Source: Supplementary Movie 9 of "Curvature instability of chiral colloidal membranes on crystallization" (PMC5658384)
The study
The authors mix purified filamentous virus M13KO7 (rods 1.2 µm long, 6.6 nm wide) with the non-adsorbing polymer PEG. The polymer pushes the rods together side by side into free sheets one rod-length thick, called colloidal membranes. Temperature is used to tune the osmotic pressure of the polymer, and the sheets are watched under the microscope. There are no cells in these samples.

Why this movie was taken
It belongs to the part on the mechanics of solid membranes, which can be broken by gently tapping or shaking the sample chamber. It films one solid membrane, already broken, after the temperature is raised from room temperature to 45 °C (label in the frames). The image is greyscale and looks like differential interference contrast, so bright and dark edges are optical relief, not a stain. Single panel; the printed clock runs from 00:00 to 05:09, apparently minutes:seconds, about 1 s per distinct frame. Scale bar 10 µm. The PEG concentration is not stated for this movie.

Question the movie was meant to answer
How do the broken edge and the shape of a solid membrane behave over time at raised temperature?

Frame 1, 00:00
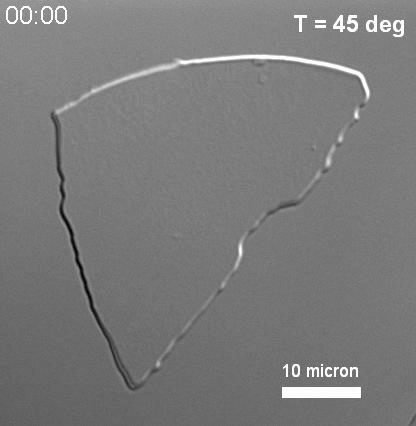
The virus rods form a solid sheet by crowding: PEG cannot enter the gaps between neighbours, so its osmotic pressure packs the rods side by side into a layer one rod-length, about 1.2 µm, thick. We see the sheet face-on, with the rods probably pointing along the viewing axis; single rods are not resolved. Rods at the rim expose more surface to the polymer, so edge length costs free energy, a line tension. In fluid colloidal membranes this tension rounds the outline by letting rods flow past one another; a solid should resist, because its rods are held in place by their neighbours. Temperature alters the polymer's pressure, so the experiment asks whether at 45 °C the broken edge can relax or the solid keeps its shape.

At the start the sheet is a wedge about 40 µm across with sharp corners, far from a disc. Its long, smoothly curved side is probably surviving original rim, while the two irregular sides are probably fracture lines; the kinks on one flank show as alternating bright and dark relief because the edge turns there. The interior carries a faint grain that the surrounding fluid lacks. This fits a solid sheet, since another membrane in the same study turns from smooth to grainy as it crystallises. Retained corners mean line tension has not yet reshaped the fragment, but one frame cannot separate rigidity from slow relaxation.

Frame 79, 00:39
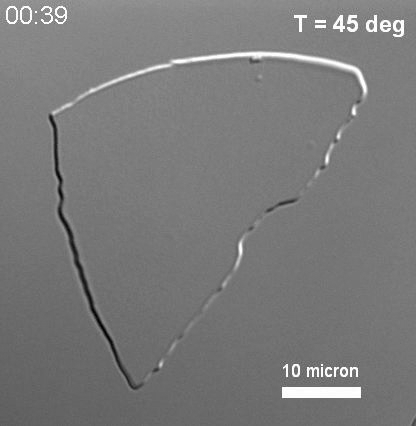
The membrane keeps its broken shape through the first 39 s at 45 °C, behaving as one plate. The whole fragment turns by a little under one degree about its lower tip, mostly in the first ten seconds, and then rocks slightly: the far corners and a small inclusion near the curved rim shift together by roughly half a micrometre, as in rigid rotation, which slow drift of the surrounding fluid could cause. The three corners stay sharp and every kink on the fractured flank keeps its place relative to its neighbours, so the edge shows no clear smoothing. The flank looks more broken up and crisper at the end, but a focus change explains that without rods moving. The outline may also grow by about 1% in area after 00:30, but the same focus change could account for so little.

Line tension should pull hardest on tight kinks, where rods need travel only a micrometre or so to smooth the edge. Their survival favours rods locked by their neighbours over free flow. The very outermost rods may be less firmly held: in the study's labelled-rod movie of a solid sheet, interior rods stay put while some edge rods still move. Slow creep over minutes also remains possible.

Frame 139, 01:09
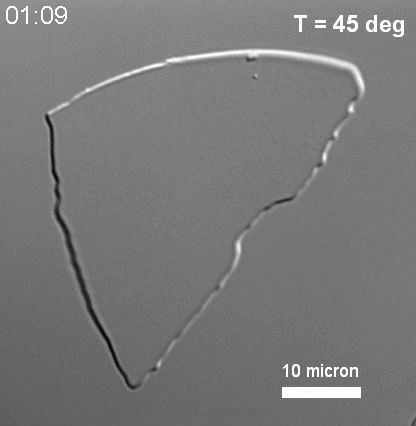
The solid membrane keeps its fracture after 69 s at 45 °C, but it seems to be swelling slightly as a whole. The fragment slides about a third of a micrometre sideways and rocks by half a degree or so, ending turned only a fraction of a degree from where it was, probably carried by slow fluid motion. The large step on the fractured flank, the smaller kinks above it and all three corners keep their order and form. The outline is now 1.5–2.5% larger in area than at the start. Weaker polymer pressure would let every rod stand slightly farther from its neighbours without changing places, so a heated solid could loosen like this; focus still shifts, so the amount is uncertain.

A second marker now sharpens into view: a small particle in or on the sheet, just inside the rim inclusion. The two stay about 2.4 µm apart. In a fluid sheet embedded particles could wander apart, so this fits locked rods, although a particle stuck to the surface would be weaker evidence.

The flank's fine dashes look softer and more continuous again, but the curved rim blurs as the particle sharpens, so refocusing or slight tilt probably explains this. Subresolution smoothing cannot be excluded, yet line tension has not visibly rounded the fragment.

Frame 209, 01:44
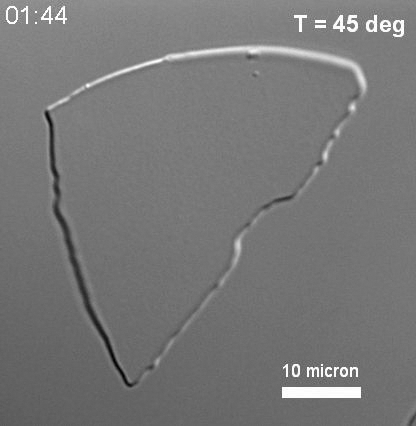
The membrane is still solid at 45 °C after 104 s: it moves without its rods visibly rearranging, while it goes on swelling slowly. It turns back by about half a degree, opposite to its first turn, and slides roughly a third of a micrometre; such rocking to and fro suits drift in the fluid better than a steady torque. All three corners, the large step and the smaller kinks keep their relative places. The rim inclusion and the inner particle move together, their spacing still near 2.4 µm. The outline is now 3–4% larger in area than at the start. The kinks survive, so this is a loosening of the whole sheet rather than flow along its edge; the probable cause is falling polymer pressure, although a wrinkled sheet lying flatter would also look larger.

The flank's fine kinks fade, sharpen and fade again in the same positions. Rods flowing down the line tension would erase them for good, so this reversibility supports the earlier reading of focus or slight tilt. In fluid colloidal membranes, the rim also undulates thermally; this one shows no resolvable undulation, as expected if neighbours lock each rod. Slower creep remains untested.

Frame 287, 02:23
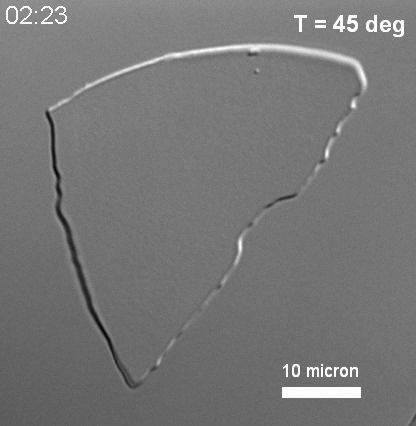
The membrane still holds its broken shape at 45 °C after 143 s, so line tension has not visibly moved rods along the edge. The fragment turns about half a degree, again in its original sense: the lower tip swings roughly half a micrometre while the region near the curved rim rises slightly. The large step, the flank kinks and the paired markers (still about 2.4 µm apart) follow as one body. Most of the turn comes between about 02:05 and 02:15 and is partly undone afterwards, so the plate rocks, as slow flow or thermal rotation could make it do. Its size changes little in this interval.

The lower tip now looks blunter, with a faint doubled contour. Because it softens while the flank kinks sharpen at the other end, the sheet has probably tilted or bent slightly out of the focal plane; slight rounding by rods leaving the exposed tip cannot be excluded. The flank argues against general edge relaxation, since its micrometre-scale kinks blur midway through the interval and then return crisp in the same places.

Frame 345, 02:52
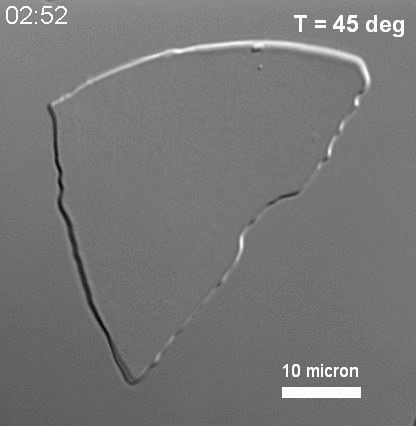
The membrane keeps its fracture at 45 °C through 172 s, moving as a whole while line tension does no visible work on its outline. The fragment turns back by a little over half a degree, undoing its last turn, and shifts roughly 0.4 µm along its long axis, away from its lower tip; most of that shift comes in the last ten seconds. All three corners, the large step and the flank kinks move together. An uneven drift shared by every part suggests flow or stage motion rather than stress relaxing inside the sheet.

The solid is not quite unchanged, however. Three particles inside the sheet, 11–23 µm apart, now lie 2–3.5% farther from one another than at the start, and the outline is about 4% larger in area. Focus at the rim cannot explain spacing between interior particles. The rods have probably moved slightly apart without changing neighbours as the polymer's pressure weakens, although flattening of a wrinkled sheet is possible.

The lower tip now gives evidence against edge rounding. Its doubled contour seems to tighten while the flank near the curved rim blurs, then returns as those kinks sharpen again. Rods lost from the tip would not restore its contour, so the tip was probably tilted or slightly bent out of focus. Three minutes have not erased micrometre-scale kinks, which fits rods caged by their neighbours.

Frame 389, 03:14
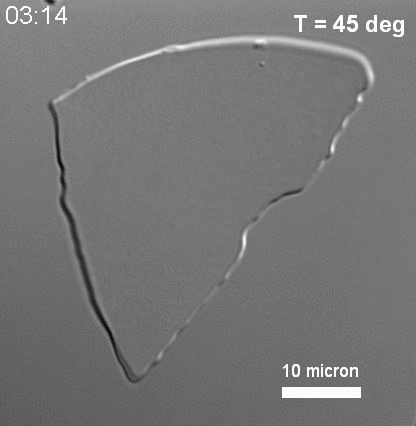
The membrane's edge begins to relax in the last few seconds before 03:14, first at the corner joining the curved rim to the kinked flank. Until about 03:10 this corner still shows its angular bend, even through the blurred rim around 03:05. From about 03:11 the bend opens into a smooth curve, as line tension would make it. The rim there has already refocused compared with 03:10, yet the angle does not return, so rods leaving the bend explain this better than tilt. The notches just below persist, softer, and the lower tip and the opposite rim corner remain sharp, so the flow is still local.

The fragment otherwise still moves as one plate. It hardly turns or shifts until about 03:06, then moves roughly 0.4 µm toward its curved rim within a few seconds, taking the large step, the lower tip and the paired markers with it. A separate particle enters view beyond the rim while the sheet moves toward it, so stage motion alone cannot explain both; local flow is a likely contributor.

The outline is now about 5% larger in area than at the start. A lattice loosened that far may hold its edge rods less firmly, which probably lets them move before the interior does.

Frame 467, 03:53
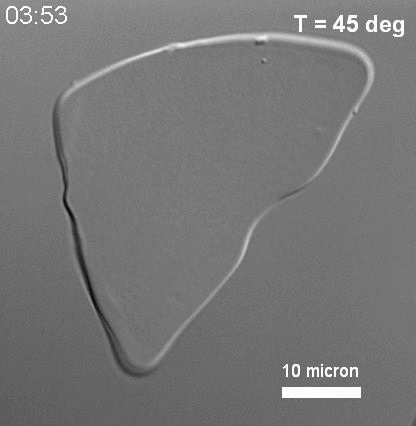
The membrane's edge now flows all round. Within about 20 s, line tension shortens the outline that had survived for three minutes. The loss spreads from the bend between the curved rim and the kinked flank down that flank, leaving a continuous edge by about 03:34. The opposite rim corner and lower tip round off by a few micrometres, mostly after 03:27, while the large step softens into a gentle curve. Refocusing does not explain this: the kinks are gone and the new contour stays smooth.

The interior probably remains solid. Its faint grain is as strong as before, even 2–3 µm inside the rim, whereas fluid membranes of this kind look smooth; the paired markers keep their spacing of about 2.5 µm and the fragment stays wedge-shaped. The far fracture line also keeps its central kink. Edge rods have fewer neighbours caging them, so melting probably starts at the rim, perhaps as slow warming weakens the polymer's compression.

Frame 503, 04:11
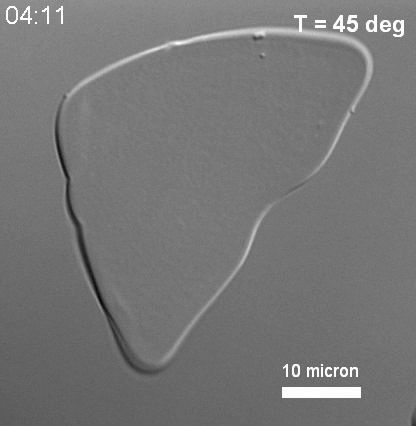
The membrane's edge keeps flowing, but more slowly than in the burst before 03:53, and now mostly along the far fracture line. Its single sharp central kink, which had survived until then, spreads into two gentler bends about 6 µm apart. This line blurs around 03:59–04:02 and returns crisp in a new shape, so focus alone does not explain the change. The adjoining rim corner broadens further and the large step softens slightly, both of which shorten the outline. The lower tip and opposite corner barely round further, as expected once their curvature, and so the driving force, has dropped.

The whole fragment also turns by about two degrees, and the rim inclusion and interior particles follow almost rigidly. Two specks at the edge do not: each seems to slip 1–2 µm along the contour, if they are the same specks throughout. That supports a mobile rim around a stiffer interior. The interior's grain, still present a few micrometres inside the rim, also argues against a sheet that is already fluid but very viscous.

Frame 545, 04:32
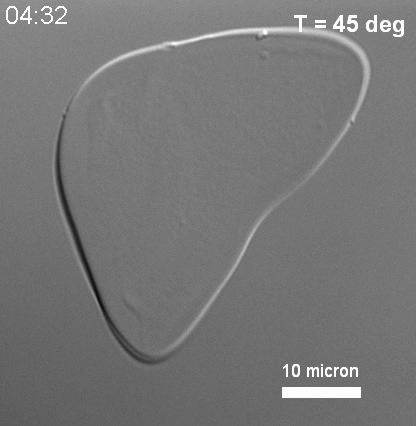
Edge rods flow again in a second burst, and line tension removes the last sharp features of the break. The far fracture line keeps its two bends until about 04:18, then becomes a smooth curve by 04:22. The adjoining rim corner next opens into a broad arc, retreating while the rim beside it bulges slightly outward, so rods are probably redistributing locally rather than being lost. The large step on the other flank grows much shallower, mostly toward the end, and the lower tip recedes by about 1.4 µm.

The two edge specks travel about 2.4 and 1.5 µm along the contour toward the tip, while the paired markers barely move and stay about 2.5 µm apart. This strengthens the case for a mobile rim. Faint relief now lies inside the edge near the corners and tip, and from about 04:29 the grain between that relief and the edge starts to fade while the middle of the sheet stays grainy. Melted rim meeting solid core would look like this: when another membrane in the same study melts on heating, a smooth fluid ring spreads inward around a grainy, wrinkled core. The fragment is still far from a disc, so the stiff core is probably slowing whole-sheet relaxation.

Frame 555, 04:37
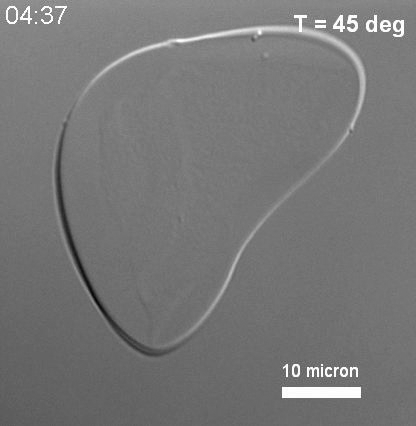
The melting front is now clearly moving inward from the edge. Until now the rim inclusion and inner particle moved almost as one; in these 5 s the inclusion slides along the rim about 0.8 µm relative to its partner. Their spacing barely changes, so separation alone would have missed this shear. The faint inner relief near the rim moves inward by roughly 1–2 µm and appears to pass the inner particle as the shear develops. The band it has crossed, 2–3 µm inside the edge, is now nearly as smooth as the surrounding fluid, while the sheet inside it keeps its grain. A front that frees rods layer by layer explains both; tilt would not strip the grain from one side of the relief only.

Line tension keeps driving the outline: the lower tip retreats about 1.2 µm while its adjoining flank bulges outward, so tip rods are probably redistributed sideways. The large step broadens into a shallow concavity. Both side specks slip about 1 µm toward the tip. The smaller core probably resists less, which would explain reshaping over longer distances.

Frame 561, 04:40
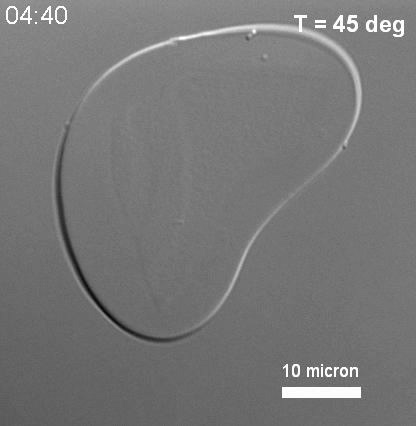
The membrane's rods flow fastest at the lower tip, where line tension pulls hardest. The tip retreats about 1.5 µm, mostly after 04:38, as its pointed end becomes a broad arc and the adjoining flank bulges about 1 µm. The faint inner relief recedes faster: its apex moves from roughly 2 µm to nearly 4 µm behind the edge. It stays V-shaped while the outer edge rounds, like a remnant of the original wedge. The sheet is grainy inside the V and smooth outside it, as expected for a shrinking solid core within a fluid rim.

The rim keeps shearing over the interior. The speck on the concave flank slips about 2 µm toward the tip, and the rim inclusion slides about 0.5 µm past the inner particle, their spacing now rising toward 3.3 µm. A speck deep in the sheet shifts only about half a micrometre. The outline remains bean-shaped, so large-scale relaxation still lags local rounding, probably because the core resists it.

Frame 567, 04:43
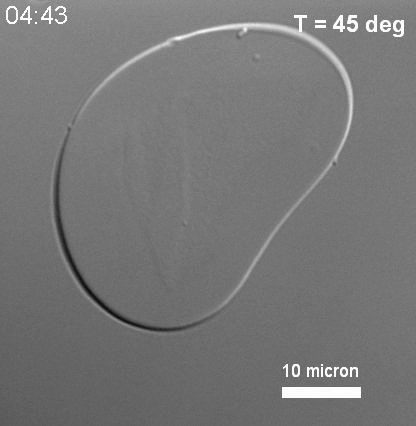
The membrane now relaxes as a whole: rod flow reaches well into the sheet, and line tension is removing the large-scale concavity as well as the local corners. The lower tip and the opposite rim lobe each retreat about 1.1 µm, while the concave flank between them moves outward by roughly 2 µm and is nearly straight. This progresses steadily, ending the lag noted at 04:40.

The inner particle now follows the rim inclusion about 1 µm in one direction, while the deep speck shifts about 0.8 µm toward the filling flank. Whole-sheet rotation cannot explain this, because the flank speck slides about 2.5 µm toward the tip, opposite to the sense such a turn would require. Rods probably stream from both ends into the concavity.

The V-shaped relief recedes further, to about 5 µm behind the tip, and slips past the deep speck. The area it encloses still carries grain while the wide margin around it is smooth, so a dwindling solid core, with less rigid area left to resist flow, fits better than a sheet that is already fluid throughout.

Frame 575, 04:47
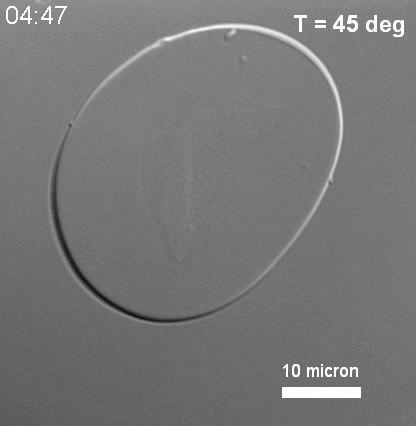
The membrane has relaxed into a fully convex shape: the concave flank passes through a straight line at about 04:44–04:45 and then bulges, moving out roughly 3 µm in all. The lower tip and the opposite lobe each retreat by about 1 µm to supply it, leaving an oval about 1.3 times longer than wide. Line tension should now drive only the slower step toward a disc.

The flow is no longer confined to the edge. The rim inclusion and inner particle move together by about 1.5 µm, while a faint particle inside the flank travels some 2 µm toward the tip alongside the flank speck. These turn in opposite senses, so the sheet is deforming.

The relief's apex retreats a further 3 µm or so and becomes rounder, while the deep speck moves about 0.9 µm the other way. A feature simply carried by the rods would not do this. A melting front closing in on a solid core would, and the grain inside the relief weakens as the core shrinks.

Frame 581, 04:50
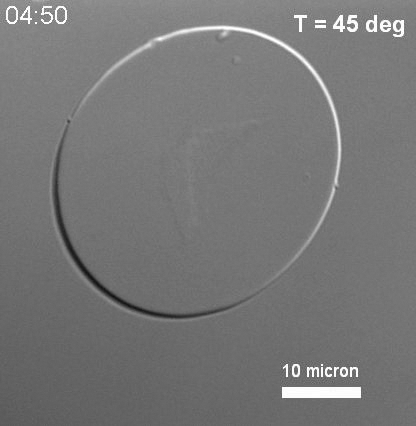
The membrane now relaxes from oval toward disc, the shape with least edge for its area. Line tension draws both ends inward by roughly 1 µm while the formerly concave flank moves outward about 1.5 µm, so the ratio of length to width falls from about 1.3 to 1.2. The flank advances more slowly than before 04:47, as expected when the differences in edge curvature that drive flow are shrinking.

Rods still stream through the sheet: the rim inclusion and inner particle shift together about 0.9 µm, while the faint flank particle and its edge speck travel 1.1–1.4 µm in the opposite rotational sense.

The interior relief shrinks and fades. Its outer border advances nearly 3 µm toward the inner one, thinning the long arm, and its arm nearer the rim recedes about 2 µm. Such narrowing fits a bent solid remnant melting from its sides and too small to hold the shape.

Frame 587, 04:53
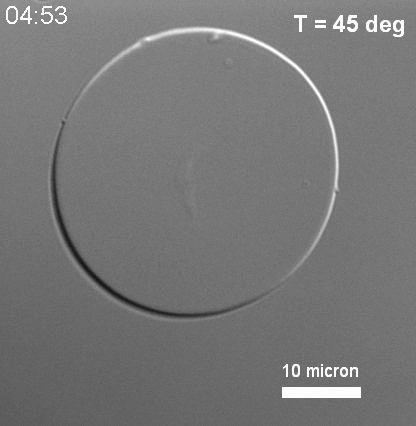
The membrane is now nearly a disc, so line tension has removed most of the excess edge. The oval's two ends draw in by about a micrometre and the sides between them move out by a similar amount, taking the length-to-width ratio from about 1.2 to roughly 1.05. The particles show that rods are still streaming, although some of their motion is a slight sideways drift of the sheet: the rim inclusion and inner particle move about 1 µm together, and the flank particle about 0.9 µm the other way around the sheet.

Inside, the relief's rim-facing arm, about 10 µm long, shortens from its tip and is gone by 04:53; the other arm shrinks from about 14 to 8 µm. Particles moving only a micrometre cannot have carried it away. The grain of the central sheet fades almost to the level of the surrounding fluid over the same seconds, so the last solid remnant is probably melting, fastest at its thin ends. The former lobe's rim looks faintly flattened, possibly an early thermal undulation of a fluid edge.

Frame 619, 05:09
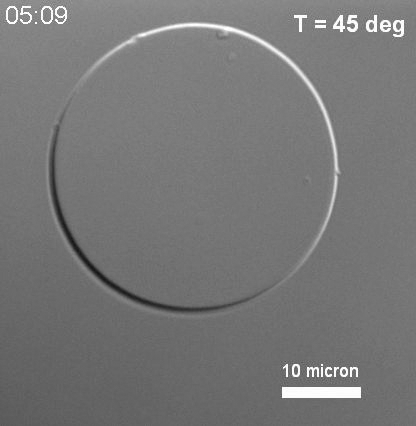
The membrane has reached the shape line tension was driving toward: a smooth disc about 36 µm across that stays round to the end of the clip. The last interior relief disappears by 04:56 and does not return, and the interior is now as free of grain as the fluid around it. A fluid membrane elsewhere in the study looks the same, so the solid core has very probably melted.

The rods remain mobile even though the outline has almost stopped changing. After allowing for the sheet's drift of about half a micrometre, one edge speck slips nearly 2 µm past the flank particle just inside it. The rim inclusion and the next speck along the edge move apart from about 9 to 11 µm. A solid would have kept those neighbours together; residual flow or diffusion along the edge could separate them.

The flattening at 04:53 was probably unfinished relaxation, since it fades into a smooth rim without resolvable undulations. The membrane has thus gone from holding its fracture to erasing it. The three-minute delay is probably mostly slow warming, since the solid kept swelling before any edge moved, but sample temperature is not measured and slow melting could add to it.

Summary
PEG's osmotic pressure crowds virus rods side by side into a sheet one rod-length thick. Rim rods expose extra surface, so line tension favours a short edge, but in a solid, neighbours cage the rods and resist it. At 45 °C the broken wedge kept its corners and kinks for about three minutes (00:00 to about 03:10), rocking by about a degree and swelling by roughly 5% in area. Edge rods then began to flow: one corner rounded from 03:11, kinks along one flank vanished by about 03:34, and the other corners rounded by 03:53. A second burst (about 04:18–04:32) smoothed the other fracture line. From about 04:29 the faint grain of the solid disappeared from the margin inward, behind a relief line that closed on a shrinking core as the rim sheared past interior particles. From 04:40 the whole sheet deformed, becoming bean-shaped, oval by 04:47 and nearly round by 04:53. The relief was gone by 04:56, and a smooth disc about 36 µm across persisted to 05:09. The sequence fits melting from the edge inward, followed by fluid relaxation.

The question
The broken edge first stays frozen, then smooths, and the fragment finally becomes a disc. The movie answers this clearly for shape: 00:00 and 02:23 show the same kinked wedge, 04:11 rounded corners, 04:43 a smooth bean and 05:09 a disc. Particles changing neighbours show that rods flowed, so refocusing or rotation cannot explain the change. Melting is well supported as the cause: the interior loses its grain exactly where it starts to flow, and another membrane in the study, warmed from 15 to 30 °C, melts the same way, with a smooth ring closing on a grainy core. There too melting begins well over a minute after the label changes, so a lag between set and sample temperature is likely. Local temperature is not measured, no unheated broken membrane is shown, and one fragment cannot fix a melting threshold. Whether this disc would refreeze on cooling is not tested here.

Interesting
First, the inner relief keeps a V-shape like the original wedge and recedes past particles, with grain only on its inner side. I am confident that it moves relative to the rods and fairly confident that it bounds the solid. Edge rounding began about 75 s before this grain loss, while the sheet 2–3 µm inside was still grainy, so the outermost rods became mobile first. In the study's labelled-rod movie, rods near the edge of a solid sheet also move more than those inside. Labelled rods followed during slow temperature steps would test this.

Second, the outline's area grows from roughly 950 to 1,020 µm², and most of this comes before any edge flow. Interior particles also spread 2–3.5% apart by 02:52, so rim blur alone does not explain it. The solid lattice probably loosens as polymer pressure falls, although flattening of a wrinkled sheet could contribute. My confidence in the growth is fairly high, in its cause moderate. X-ray spacing during heating would check it.

Third, a small break in the curved rim, present at 00:00, apparently survives to 05:09, although line tension erases larger kinks. Similar small breaks sit on the rim of a fluid membrane in the study. It could be a trapped particle or a defect where rod twist changes handedness. This is a guess; quantitative polarised-light imaging of rod tilt could distinguish them.

